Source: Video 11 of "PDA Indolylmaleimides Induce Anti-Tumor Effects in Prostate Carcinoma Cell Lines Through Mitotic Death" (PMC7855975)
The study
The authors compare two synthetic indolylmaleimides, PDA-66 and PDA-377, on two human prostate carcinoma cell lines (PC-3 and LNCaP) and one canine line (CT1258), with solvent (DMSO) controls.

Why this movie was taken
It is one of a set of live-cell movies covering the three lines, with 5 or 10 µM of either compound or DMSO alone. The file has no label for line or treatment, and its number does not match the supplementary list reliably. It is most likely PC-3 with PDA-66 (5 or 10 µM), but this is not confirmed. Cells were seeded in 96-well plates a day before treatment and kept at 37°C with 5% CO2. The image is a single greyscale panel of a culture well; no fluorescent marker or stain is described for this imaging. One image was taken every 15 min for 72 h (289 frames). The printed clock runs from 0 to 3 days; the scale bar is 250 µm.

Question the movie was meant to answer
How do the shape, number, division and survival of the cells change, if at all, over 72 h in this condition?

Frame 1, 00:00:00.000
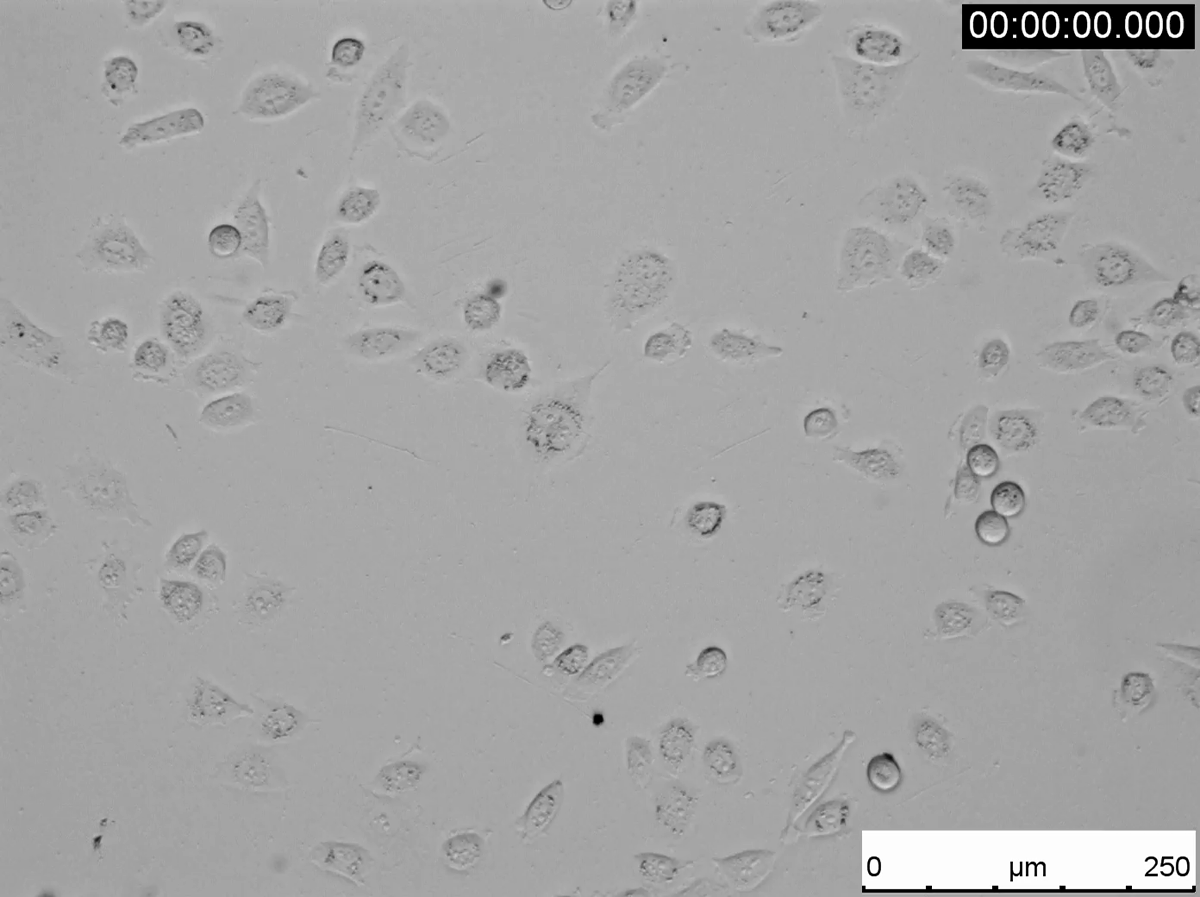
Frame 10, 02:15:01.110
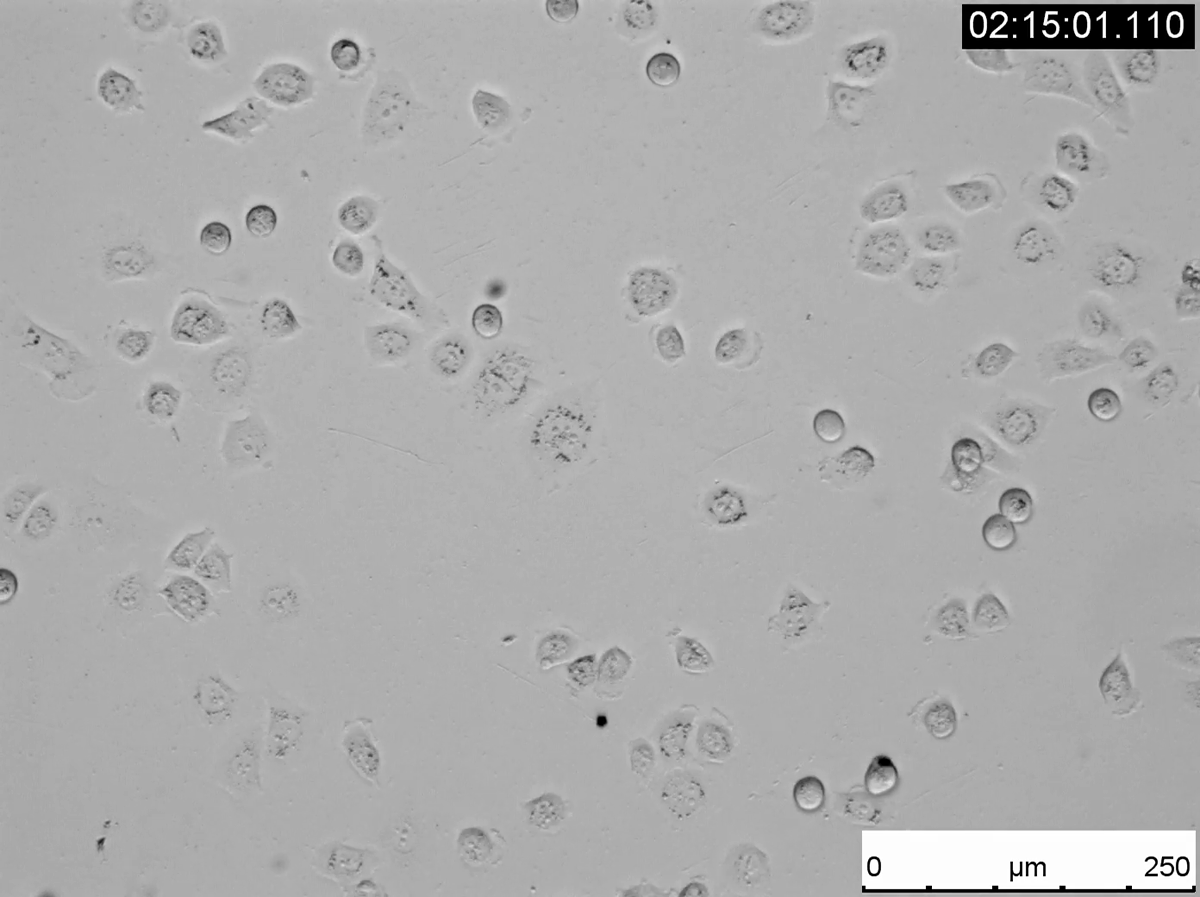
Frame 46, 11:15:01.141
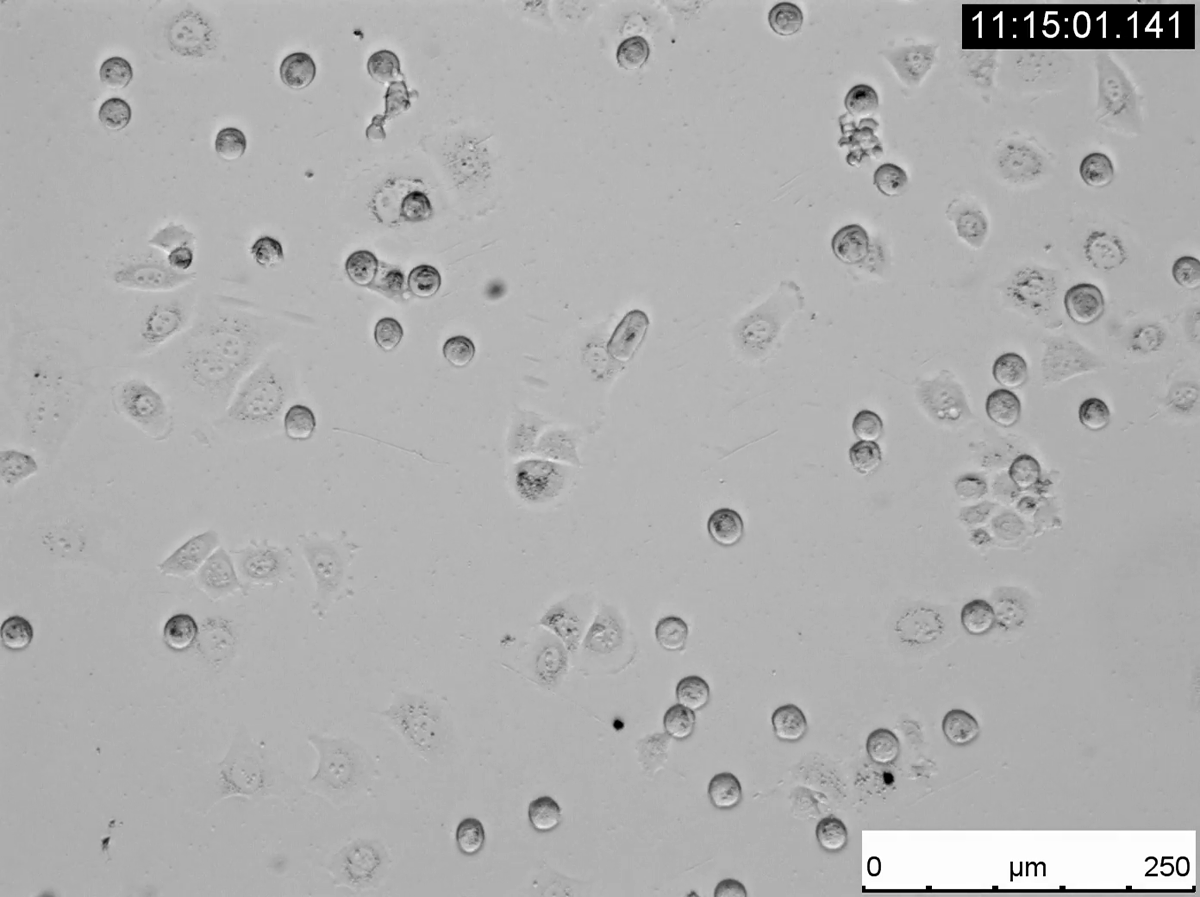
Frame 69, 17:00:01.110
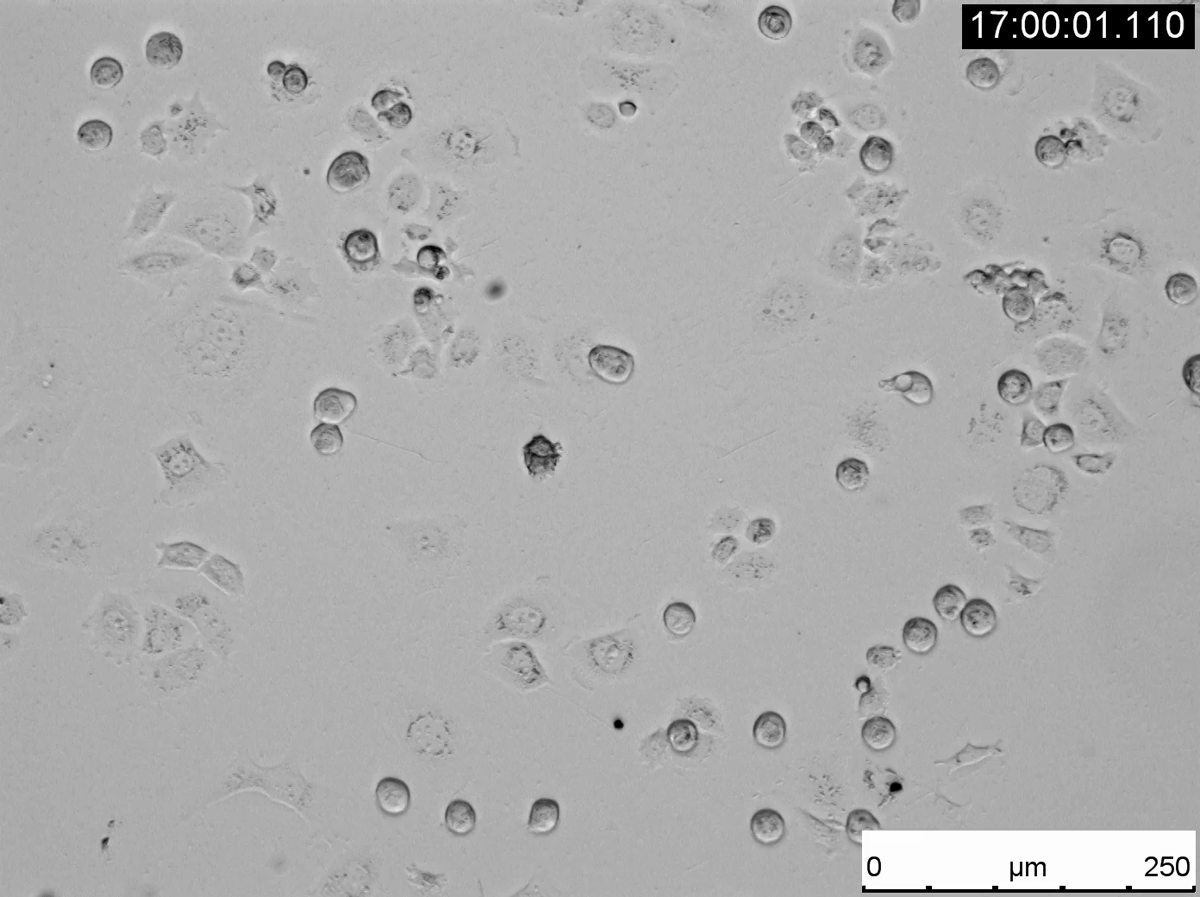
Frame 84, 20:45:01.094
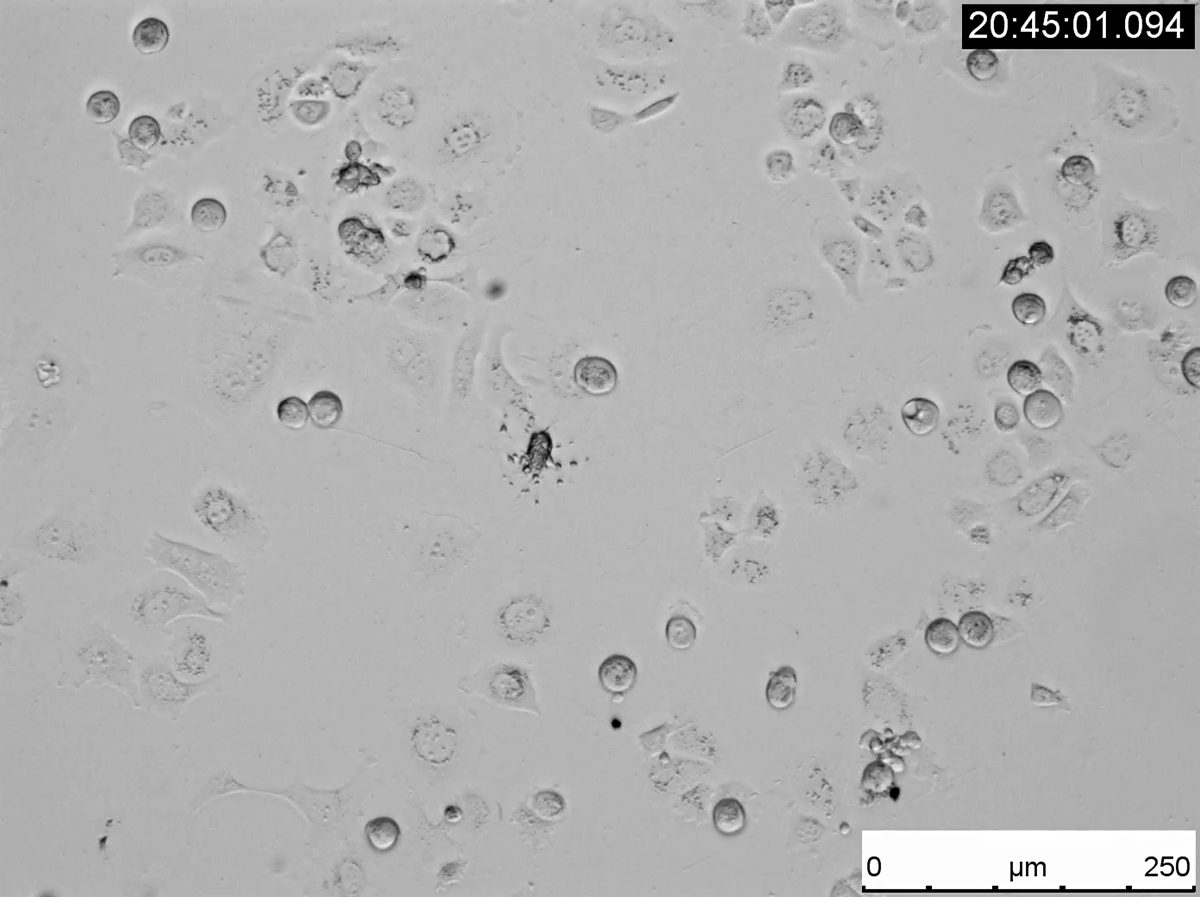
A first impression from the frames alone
Exit from long arrest is a violent multi-way cleavage, and many pieces separate and re-spread. Seen: cells stay smooth spheres for hours, become grape-like clusters within one or two 15-min samples, then give way within about an hour to several unequal flat bodies, some of which persist. Known: slippage from a microtubule-poison arrest often gives one tetraploid cell with little or no completed cleavage. Inference: the cytokinesis machinery switches on strongly without one spindle axis, so the agent may leave enough microtubules for multipolar furrows, or force CDK1 down suddenly as a kinase inhibitor could. This is more specific than simple mitotic arrest.

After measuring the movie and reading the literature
Long-rounded cancer cells split into several spreading pieces
Cancer cells that had stayed round for hours abruptly bulged into a cluster of lobes in all 23 exits that could be read; in 3 of 8 well-isolated ones at least three separate bodies were still there four hours later, while in others lobes or pieces merged back.

First, what cannot be settled. The movies carry no label for DNA, microtubules, furrow proteins or caspase, there is no matched nocodazole arrest, and I scored by eye without blinding. The mechanism is therefore untested.

What is seen is clear. Cells round up early and stay round: 14 spheres at the start, 42 at 12 h, 11 at 24 h. Tracked spheres last a median 9.5 h, against 1.2 h in the DMSO-like movie. That looks like a spindle-checkpoint arrest.

The exit is abrupt. The right-hand trio turn from smooth balls into knots of lobes between frames 33 and 40, leaving about seven or eight bodies by frame 46. The giant cell lobes at frame 40 and becomes one large and two small spread bodies. Of 36 track ends drawn, 23 exits could be read, and all 23 passed through lobes; readability was judged after viewing, so this is not a rate.

The claim of multi-way cleavage must be narrowed. In eight well-isolated exits, three (#9, #37, #60) still had at least three bodies at 4 h. Two fell from three bodies to two, one from three to one, one had two, and the giant's small parts were not followed. One body in #37 has a visible nucleus; most small ones show none. Two exits (#59, #87) look like death, and the giant's main piece dies about 11 h later.

Lobed exits recur in Video_2 (6 of 6 readable), Video_3 (8 of 12 rows) and Video_10 (2, both re-fusing). About five readable DMSO-like divisions gave none with three or more bodies. That control is small.

The best account is slippage with contraction not placed by one spindle axis. Residual multipolar spindles are not excluded. Apoptotic blebbing alone does not fit pieces that spread and last. A sudden CDK1 drop fits poorly with exits spread over about 15 h, although the trio and one pair exit close together.

The source paper holds part of this: Fig 2 shows one cell making two unequal daughters that re-merge, and Fig 1 shows multinucleate cells. The nearest opened outside paper describes violent blebbing with ectopic furrows and re-fusion at mitotic exit in electric-field-treated HeLa. What remains is a new case of a known kind: several persistent bodies after a long arrest. The drug is unknown; file order hints at PDA-377.

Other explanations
1. Multipolar division with residual microtubules: about 20%. For: 2-4 bodies, some nucleated (#14, #37); low-dose poisons give 3+ daughters. Against: median 9.5 h arrest, very unequal and often nucleus-free pieces, more early lobes than final bodies. Not tested: no tubulin or DNA label.
2. Apoptotic blebbing as the general cause: about 10%. For: grape-like look, Fig 2C labels a similar shape apoptotic bodies, #59, #87 and Video_3 #24 look like death, dark debris accumulates, and the giant's main piece dies later. Against: bodies re-spread and persist. Not tested: no caspase label.
3. Sudden CDK1 fall by direct inhibition: about 3%. Against: drug present from the start, readable exits spread from f33 to f95, about 15 h. For: the trio exited within about 2 h of one another and the #46/#49 pair together, so neighbours are not wholly independent. Not tested.
4. Imaging artefact: about 2%.

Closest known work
Nearest opened: PMC4444126 (passages). HeLa in alternating electric fields bleb violently at metaphase exit, ascribed to ectopic furrows and septin loss; some coalesce into one binucleate cell, a few divide, some die. Same: violent lobed exit, re-fusion, large multinucleate survivors. Differs: no long arrest, a field rather than a drug; several persistent separate pieces are not described in the passages read.
PMC7855975 (source, opened): one cell with two unequal re-merging daughters.
PMC10602348 (passages): low-dose microtubule poisons, 3+ daughters, frequent partial cytokinesis failure. Differs: doses without strong arrest, spindles imaged.
PMC5711930 (passages): slippage with tubulin drugs plus an Aurora B inhibitor; no comparable fragmentation in the passages returned.
Search text only, not opened: PMC6274067, PMC2834648, PMC6721694.
Recalled, not found by search: 'mini segregant' extrusion of mitotic HeLa and C-phase contractility in nocodazole. Leads only, and they could remove the remaining novelty.
Left as new: after long arrest in this setting, 3 of 8 isolated exits keep three or more separate bodies for at least 4 h.

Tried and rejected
Contrast-blob detector found 1-11 spheres where dozens are visible: discarded. Gradient-voting circles replaced it and were checked by overlay.
Automatic fate counts were not attempted: tracks mix flat cells, label overlap and linking losses.
Dropped from my first version: 'often 2-4 bodies' without a denominator, 'nearly all' exits, and 'a sizeable share' completing several cuts. The counts support 23 of 23 lobed (post hoc readability) and 3 of 8 with three or more bodies at 4 h.
Also dropped: neighbours exiting strictly 'one by one'; the trio and the #46/#49 pair exit close together. 'Treatment effect' is weakened too: it rests on one DMSO-like movie with about 5 readable divisions.
The file-order test with Video_12 suggests but does not prove the label. A listing in a check showed folders I had not then opened; only movies opened with the tool were used.

